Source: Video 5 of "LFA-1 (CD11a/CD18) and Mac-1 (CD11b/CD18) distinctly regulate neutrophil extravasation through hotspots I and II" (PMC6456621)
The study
The authors use two-photon intravital microscopy of the cremaster muscle in living, anaesthetised mice, with electron microscopy and integrin reporter mice, to study how neutrophils leave inflamed blood vessels and what the integrins LFA-1 and Mac-1 do in it.

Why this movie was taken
To follow neutrophils in and around the wall of a stimulated vessel over time. The mouse is LysM-GFP, so neutrophils are green. Red marks blood vessels; it is most likely intravenous Texas Red-dextran filling the lumen, though the label is not stated for this movie. Yellow is where green and red overlap in the image. The vessel was stimulated with the bacterial peptide fMLP. Single panel. The methods give image stacks 25-30 µm deep in 1 µm steps, every 30 s; the printed clock runs from 0 to 16 min over 33 frames. Scale bar 20 µm.

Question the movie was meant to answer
Where are the neutrophils relative to the vessel, and how do their positions, shapes and movements change over time?

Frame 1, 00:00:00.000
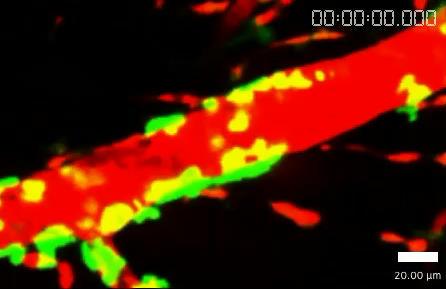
The vessel, about 33 µm wide and probably a postcapillary venule, is already inflamed: LysM-GFP neutrophils crowd its wall while few lie out in the muscle tissue, most of these close to a small side branch. In such venules, fMLP acts on neutrophil formyl peptide receptors and drives integrin activation. From other work, LFA-1 mainly supports firm adhesion and Mac-1, through endothelial ICAM-1, supports crawling (PMC3603207). Cells then cross the endothelium and must still pass the pericytes and basement membrane, often pausing between these layers. The movie probes where neutrophils sit along that route and how they move.

Rounded cells overlapping the dextran-like lumen signal could be adherent inside, or lie above or below the lumen if this is a projection of the stack. More telling is the long, smooth GFP band hugging one edge, free of plasma signal on its outer side: several neutrophils seem flattened together along the wall, probably held between the endothelium and its basement membrane or pericytes. Its inner border overlaps the lumen and bulges into it, so crossing cannot be assumed complete. Neutrophils also gather around the side branch, whereas one long stretch of the main vessel is nearly bare, so recruitment is patchy. Outlying plasma-marker segments are probably capillaries, though dextran-laden macrophages are possible. A single frame cannot show direction of travel.

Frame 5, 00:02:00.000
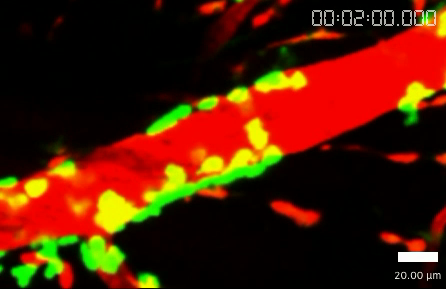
The neutrophils are crawling and changing shape within half a minute, and they now sort into two populations at the wall. Along the band, rounded cells that overlap the plasma marker pull apart from a thinner, flatter layer with little overlap. The band briefly split and rejoined, so it is several motile cells sharing one track. This strengthens the idea that the flat cells lie beyond the endothelium, probably confined by pericytes or basement membrane, while the rounded ones remain luminal. On the opposite wall, a GFP body loses most of its plasma overlap and stretches to about 25 µm along the vessel, consistent with completing a crossing and spreading beneath the endothelium; at that length it may be two cells in line.

On the far side of the branch mouth, wall-straddling neutrophils also lose overlap and push outward. A neighbour that was already outside the main vessel leaves a small plasma-labelled segment and crawls off, so some cells have already passed the outer barrier. The cluster at the branch mouth keeps changing outline and enlarges, probably by gathering neighbours, while the bare stretch remains bare.

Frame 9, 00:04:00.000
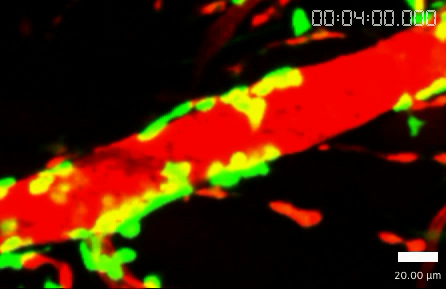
Neutrophils are changing layers and travelling along the wall, and the first ones seen to leave it move into tissue. Beyond the branch mouth, the straddling cells slip outward from 2:30, one crawling away along the vessel and another away from it, so that by 4:00 their stretch of wall is nearly bare. Between 2:30 and 3:00 the flat band breaks into two groups, leaving a clear gap by 4:00. The group farther from the branch becomes shorter and thicker, bulging outward. The cluster at the branch mouth spreads along the wall as a strip, while a rounded, plasma-free cell bulges outward beside it from about 3:00. Probably luminal cells are spreading before crossing while others press on the pericyte or basement-membrane layer.

A neutrophil over mid-lumen moves about 10 µm crosswise and joins cells on the opposite wall; travel perpendicular to flow argues for integrin-dependent crawling rather than drift. Another brightens in the tissue and moves away at roughly 10 µm/min, although its exit was not seen. At the distant end of the band's wall, past the bare stretch, an outer cell draws away but a faint tail still joins it to the wall. The 25 µm body on the wall opposite the band pinches into two at 3:00 and reconnects, so it is probably two cells in line.

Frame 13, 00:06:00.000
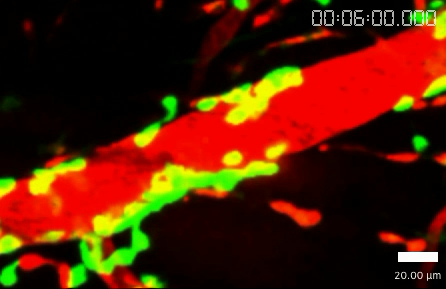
Neutrophils are now pushing through the outer wall and pulling their rear ends free. On the wall opposite the band, a flattened neutrophil thickens at one end by 4:30, lifts outward from 5:00, and by 6:00 its plasma-free head lies about 10 µm beyond the wall. A thin neck joins it to a body still overlapping the lumen. That shape suggests squeezing through a narrow opening, probably between pericytes or through weak basement membrane, though two cells in line could look the same. Near the branch, the bulging cell similarly extends on a neck and touches the extravascular cluster by 5:30; a shared exit is possible.

At the distant end of the band's wall, the outer cell stretches its tail until about 5:00, then lets go, rounds up and moves off. In other work, the uropod of an exiting neutrophil stays trapped at the wall until its integrins close (PMC10431918).

Inside the band, a rounded, overlapping cell separates inward, while the gap closes by 6:00. As it closes, plasma marker appears faintly in the tissue from 5:30, strongest beside the group farther from the branch and absent across the vessel, so the wall is probably leaking briefly where cells are pressing through.

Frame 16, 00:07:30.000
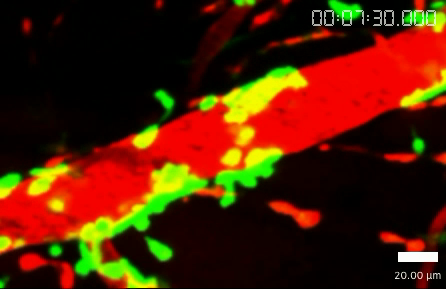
Breaching of the outer wall is now spreading along the band, and one neutrophil completes its exit there. Near the branch, the necked cell parts from the extravascular cluster by 6:30, draws out a thin tail by 7:00 and is free by 7:30, roughly 4.5 minutes after its bulge first showed. Another bulge forms where it left, suggesting reuse of a permissive gap between pericytes or in the basement membrane. The group farther from the branch, smooth at 6:00, becomes lobed as several cells push outward and one reaches about 10 µm; the gap between groups reopens. This supports earlier confinement beneath an outer layer, now yielding at several points. Plasma marker next to this group fades from its 6:00 level while persisting deeper in the tissue, as expected if a short leak is spreading outward.

On the opposite wall, the outer head moves farther away on a thinning neck, but its luminal-side body barely shrinks. Either its rear is stuck or, increasingly plausibly, these are two cells in line.

Meanwhile, a rounded cell separates inward from that wall's cluster and stays over mid-lumen, so adhesion and rearrangement there continue alongside exit.

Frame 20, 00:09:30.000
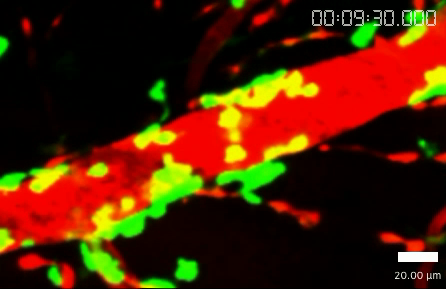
The two layers at the wall are now separating clearly. In the group farther from the branch, rounded luminal neutrophils slide along the wall as a row by 8:30, while the outer, plasma-free cells regroup on the far side of the vessel edge. Their lobes briefly close into a ring at 8:30 and reopen into one elongated mass with a short outward arm. These cells are probably past the endothelium but still holding to the outer wall or to one another. The faint plasma marker in the tissue is now highest away from the wall, at 8:30, then falls: the leak pulse has probably spread outward and ended even though cells are still crossing.

Near the branch, the freed neutrophil travels about 8 µm/min through tissue, but the bulge behind it only broadens, so reuse of that exit is not yet supported. On the opposite wall, the outer head strains to about 17 µm from the vessel while its thin tail still reaches the wall, consistent with slow uropod release.

Exit is not one-way dispersal: a tissue neutrophil approaches the vessel at about 16 µm/min. Meanwhile, cells over mid-lumen shift only slightly despite probable flow, so they are probably adherent, and new rounded cells appear over the lumen, perhaps freshly arrested.

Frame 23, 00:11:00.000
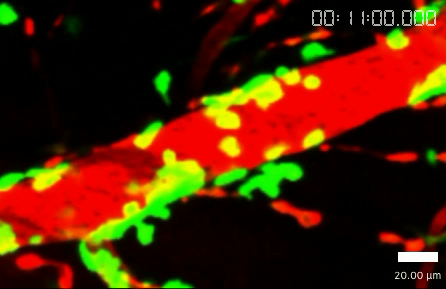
Neutrophils are completing exit through the outer wall while others only begin to cross. On the wall opposite the band, the straining head frees its tail between 10:30 and 11:00, about six minutes after it first lifted outward. Its shortened rear still points at the wall, where another neutrophil remains, about two-thirds overlapping plasma. This settles the earlier ambiguity: there were two cells in line, and the second may follow through the same site.

Near the branch, the broad bulge stretches outward by 10:00, and by 11:00 two rounded heads project on necks, so reuse of a permissive region is again plausible. Farther along, the outer mass pulls clear, leaving one flat cell on the wall. Plasma marker in the tissue there is nearly back to its early level, so this departure leaves no comparable leak. In the opposite cluster, a small plasma-free knob appears beside a luminal cell by 11:00, perhaps its leading part crossing the endothelium.

One isolated luminal neutrophil disappears by 10:00, probably detached by flow. The tissue neutrophil that had approached the vessel now turns and runs parallel to it at about 18 µm/min with its tail trailing, much faster than cells negotiating the wall, suggesting that the barrier limits exit speed.

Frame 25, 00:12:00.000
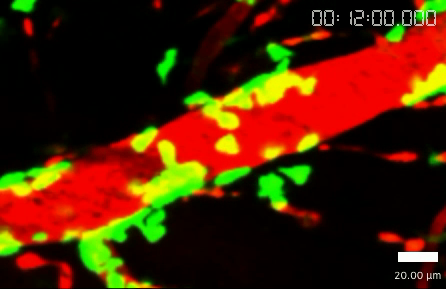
Neutrophils are crossing at several separate sites, and crossing can be fast once begun. On the wall opposite the band, far from the branch, a rounded cell loses its plasma overlap within a minute and ends just beyond the vessel edge. In the same wall's cluster, the small knob lengthens outward to roughly 10 µm, supporting its reading as a leading part, while a second plasma-free body spreads from the cluster's other end. The fast tissue neutrophil reaches the knob and slows, perhaps through contact or a local attractant.

The luminal cell beneath the freed one now overlaps plasma over nearly nine-tenths of its area, up from two-thirds, so it has not followed; it may have retracted or reoriented.

The outer mass separates into a single cell and a larger body, which reaches onto a small plasma-labelled segment, showing that earlier clumping was reversible. Near the branch, the two heads swing together but remain tethered. Inside, one neutrophil extends across the lumen and another joins the opposite cluster, so intraluminal crawling continues.

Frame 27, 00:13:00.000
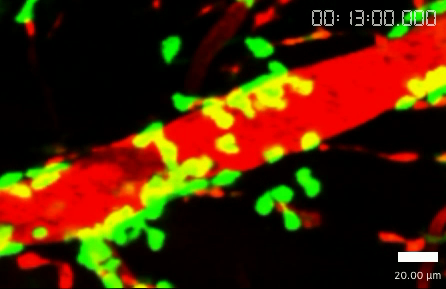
Neutrophils are rearranging on both sides of the wall, and contact outside the vessel proves brief. The tissue neutrophil at the knob separates by 12:30 and moves off at roughly 12 µm/min, while the knob becomes shorter and rounder but stays outside. Probably that leading part is held back by its still-uncrossed body. At the cluster's other end, the plasma-free body moves outward, leaving a narrow link toward the wall, so exit is progressing there.

Luminal neutrophils in this cluster loosen into separate lobes. Others make an end-to-end chain across the vessel; they probably crawl on its near or far wall, since a true bridge would face the full flow. More luminal cells line the band toward the branch, where one head now hangs on a thinner neck.

The larger part of the former outer mass now shows three lobes, one stretched along the plasma-labelled segment, so it probably holds three cells, one perhaps using a capillary as a track.

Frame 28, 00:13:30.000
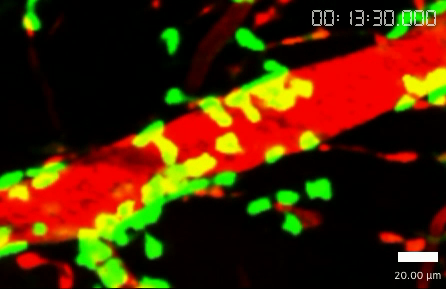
Several neutrophils approach rear release from the outer wall together, while luminal cells remain attached. Near the branch, the head now hangs by only a very thin strand, about 2.5 minutes after it first projected, and its tapered rear points at the band. It and the earlier leaver project from the same stretch, which strengthens the case for a permissive region between pericytes or in the basement membrane, though not one shared pore. The neighbouring head has been drawn back into a smoother strip, so protruding does not commit a cell to leaving.

On the opposite wall, the plasma-free body advances about 5 µm, its link to the wall thinned to a faint strand: the front moves at tissue speed while the uropod probably still holds.

The three-lobed outer mass separates into three cells, confirming that count. Inside, two neutrophils at the cluster extend narrow lobes toward mid-lumen while others pack together again, so the loosening there was transient.

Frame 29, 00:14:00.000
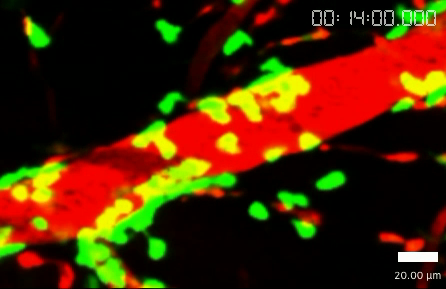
Tissue neutrophils, now clear of the wall, crawl quickly and independently, while most cells at the wall hold position. The former outer mass disperses: one neutrophil shifts 6-7 µm past the small plasma-labelled segment and another moves about 7 µm away, roughly 13-14 µm/min, but a third mainly rounds up and the fourth stretches along the segment. One interval is too short to tell whether a shared attractant guides them. Another neutrophil slides about 10 µm beside a distant plasma-labelled strand, again consistent with capillary guidance.

On the opposite wall, the plasma-free body at the cluster's end has all but lost its strand, so its uropod is probably letting go, about 2.5 minutes after the body emerged. Near the branch, the thin strand still joins the head to the band; its body has rounded up, so slow uropod release is again holding a cell back.

Inside, the lobes at the cluster and the isolated mid-lumen cell barely shift, so adhesion persists. Two neutrophils at the lumen edge near the dispersing cells keep their plasma overlap and show no sign of crossing. Along the band, the outer cells reconnect into a continuous strip, so some remain confined against the wall.

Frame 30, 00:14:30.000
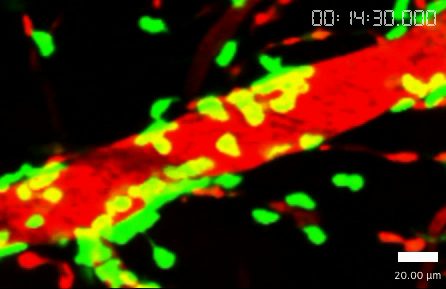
Neutrophils that have cleared the wall keep crawling, and four neighbours near the small plasma-labelled segment now head roughly the same way, slightly outward along the vessel and away from the branch. They move about 4-9 µm in 30 s while the vessel stays put, so this is migration rather than tissue drift. Two lose their overlap with the segment, so guidance by it was brief. The fastest becomes two-lobed with a waist, perhaps one cell squeezing through matrix, though two cells in line remain possible. Their common heading is compatible with a local attractant, although neutrophils across the vessel move differently, one back toward its wall.

Near the branch, the tethered body advances about 6 µm and becomes teardrop-shaped, its thin tail still reaching toward the band: the front pulls while the uropod probably holds.

On the opposite wall, the body that was letting go is now free of its cluster, yet it draws back along the vessel and touches the plasma-free part of a wall-straddling cell, so release does not send every cell straight into tissue. At the bare lumen edge, one luminal neutrophil flattens along the wall and loses its outer fringe, consistent with spreading or crawling, not crossing.

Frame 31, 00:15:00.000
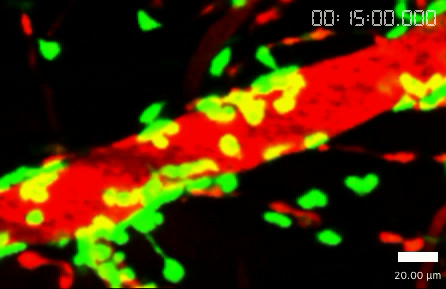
The tethered neutrophil near the branch shows rear release as the slow step: its body advances about 8 µm in 30 s, while its thin tail stretches to roughly 12 µm and still ends at the same place on the band. The front pulls at tissue speed, so the uropod is probably still stuck at the wall, by persistent integrin adhesion or by being trapped in its exit gap.

At that band, the smooth outer strip becomes lobed again, and the branch-mouth cluster loosens into several rounded bodies, consistent with renewed pushing outward, though none leaves. In the opposite cluster, the plasma-free knob stretches outward with its tapered rear on the wall.

The four tissue neighbours keep the same heading for a second interval, at about 12-14 µm/min, which strengthens the case for a shared local cue. The waisted cell bends into a V, so squeezing through matrix now looks less likely than two competing fronts, or two touching cells. Mid-lumen cells barely shift.

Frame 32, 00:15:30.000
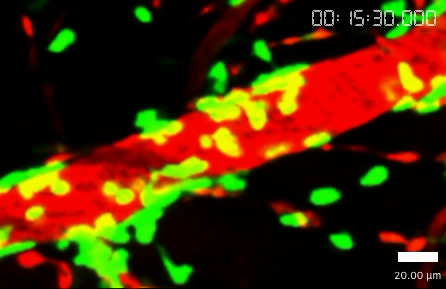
Two neutrophils release their rear ends from the outer wall. Near the branch, the long tail detaches between 15:00 and 15:30: its tip now lies about 7 µm from where it was anchored and moved roughly twice as far as the body, so the rear recoils once its hold fails. That is about 4.5 minutes after the head first projected, confirming slow rear release. The band bulges outward beside the departure site, again suggesting a permissive region. In the opposite cluster, the outstretched knob also separates, with its tapered rear toward the wall, likewise about 4.5 minutes after it first appeared.

Movement is not only outward: on that side, the tissue neutrophil that ran along the vessel earlier crawls about 7 µm back to the wall, and the recently released one draws in against the straddling cell.

The four tissue neighbours keep their heading at about 12-15 µm/min. The V-shaped one compacts into one teardrop, favouring a single cell whose competing fronts resolved. Luminal cells along the band round up and separate, and a small body appears at mid-lumen, perhaps a new arrival.

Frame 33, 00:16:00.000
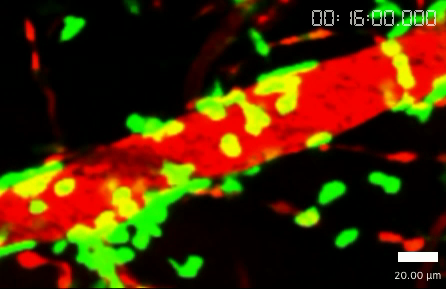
The neutrophil freed near the branch now pulls in its rear, since its tail tip advances about 9 µm and its body about 6 µm. The tail shortens to a stub, as expected once rear adhesion is lost and the cortex contracts. At its departure site the band becomes more lobed, but no further cell leaves. Far along that wall, past the bare stretch, a plasma-free body pushes a pointed tip about 5 µm outward, probably starting another exit.

Across the vessel, the returning neutrophil draws against the wall, leaving only a spike outside. Its neighbour at the straddling cell slides along the wall, so outer-wall crawling continues without re-entry being shown.

The four tissue neighbours lose their common course: they slow, those that can be followed to about 6-12 µm/min, and one veers and becomes waisted again. This weakens the shared-cue idea and leaves one cell or two unresolved.

Inside, neutrophils again form a chain across the vessel, at its end far from the branch, while the small mid-lumen body is no longer separate, having merged or detached. As the movie ends, many cells remain at the wall, in different stages of crossing.

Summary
FMLP-activated neutrophils adhere to the vessel wall, probably crawl on and cross the endothelium, then must pass pericytes and basement membrane. At 0:00 they crowd the wall, with few in tissue. By 2:00 the band separates into rounded cells overlapping plasma and a flat, plasma-free layer, probably embedded beneath the endothelium. Cells slip off the wall beyond the branch by 4:00, others push outward on necks by 6:00, and the band becomes lobed at several points by 7:30, when a necked cell leaves it. Plasma marker briefly enters the tissue beside the band from 5:30. A cell on the opposite wall frees its tail by 11:00; a mass from the band pulls clear by then and disperses as four cells from 13:30. A second neutrophil near the branch projects by 11:00 but detaches only by 15:30. Tissue cells usually move at about 8-18 µm/min, whereas four cells took about 4.5-6 min from first projecting to letting go of the wall, so the outer wall and rear release appear to slow exit. Luminal cells keep rearranging, and at 16:00 many still occupy the wall.

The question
Partly answered. Neutrophils progress from mostly wall-associated (0:00) to wall-associated plus scattered in tissue (14:30, 16:00), and GFP area free of plasma overlap more than doubles, from about 1,250 to 2,900 µm². They are rounded or lobed over the lumen, flat along the wall, necked or tailed while leaving (7:30, 14:30), and compact or elongated when crawling outside. Movement is not only outward: one tissue cell runs along the vessel and returns to its wall by 16:00, and another draws back after releasing. Passage through the outer edge is clear. The flat layer fits embedment in the endothelial basement membrane, the authors' reading in their caption, but passage through endothelium is only inferred from lost plasma overlap, because endothelium, pericytes and basement membrane are unlabelled, and overlap in a probable projection can place a cell above or below the lumen. The movie does not test LFA-1 or Mac-1.

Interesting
1. Neutrophils leave repeatedly from one stretch near the branch, while part of the vessel stays nearly bare. Local permissive gaps in the outer wall could explain this; in other cremaster work, neutrophils use matrix-poor regions aligned with pericyte gaps (PMC3448630) and exit hotspots lie near mast cells (PMC9672103). Moderate confidence in a shared region, low in a shared pore. Test: label pericytes, mast cells and laminin or collagen IV, and map exits in three dimensions.

2. Rear release is slow: one tail stretched to about 12 µm, then recoiled (15:00-15:30). The uropod may be held by integrin adhesion or trapped in a narrow gap; delayed uropod detachment is known from other work (PMC10431918). High confidence in the delay, low in its cause. Test: image LFA-1 at the tail, block LFA-1 after the body exits, and look for membrane left behind.

3. Plasma marker leaks faintly and briefly while many exits leave no such trace. It rises beside the group farther from the branch at 5:30-6:00, spreads outward to peak deeper at 8:30, and is nearly gone by 11:00, with no rise across the vessel; a weaker haze at the same place fades after 0:00. One brief opening in the wall could explain this, whereas contractile endothelial pores normally limit leakage during diapedesis (PMC4737874). Moderate confidence in the pulse, low in its cause, since the lumen display is clipped and no endothelium is labelled. Test: quantify raw interstitial signal with dextrans of several sizes beside labelled junctions, with a leak-inducing control such as histamine.

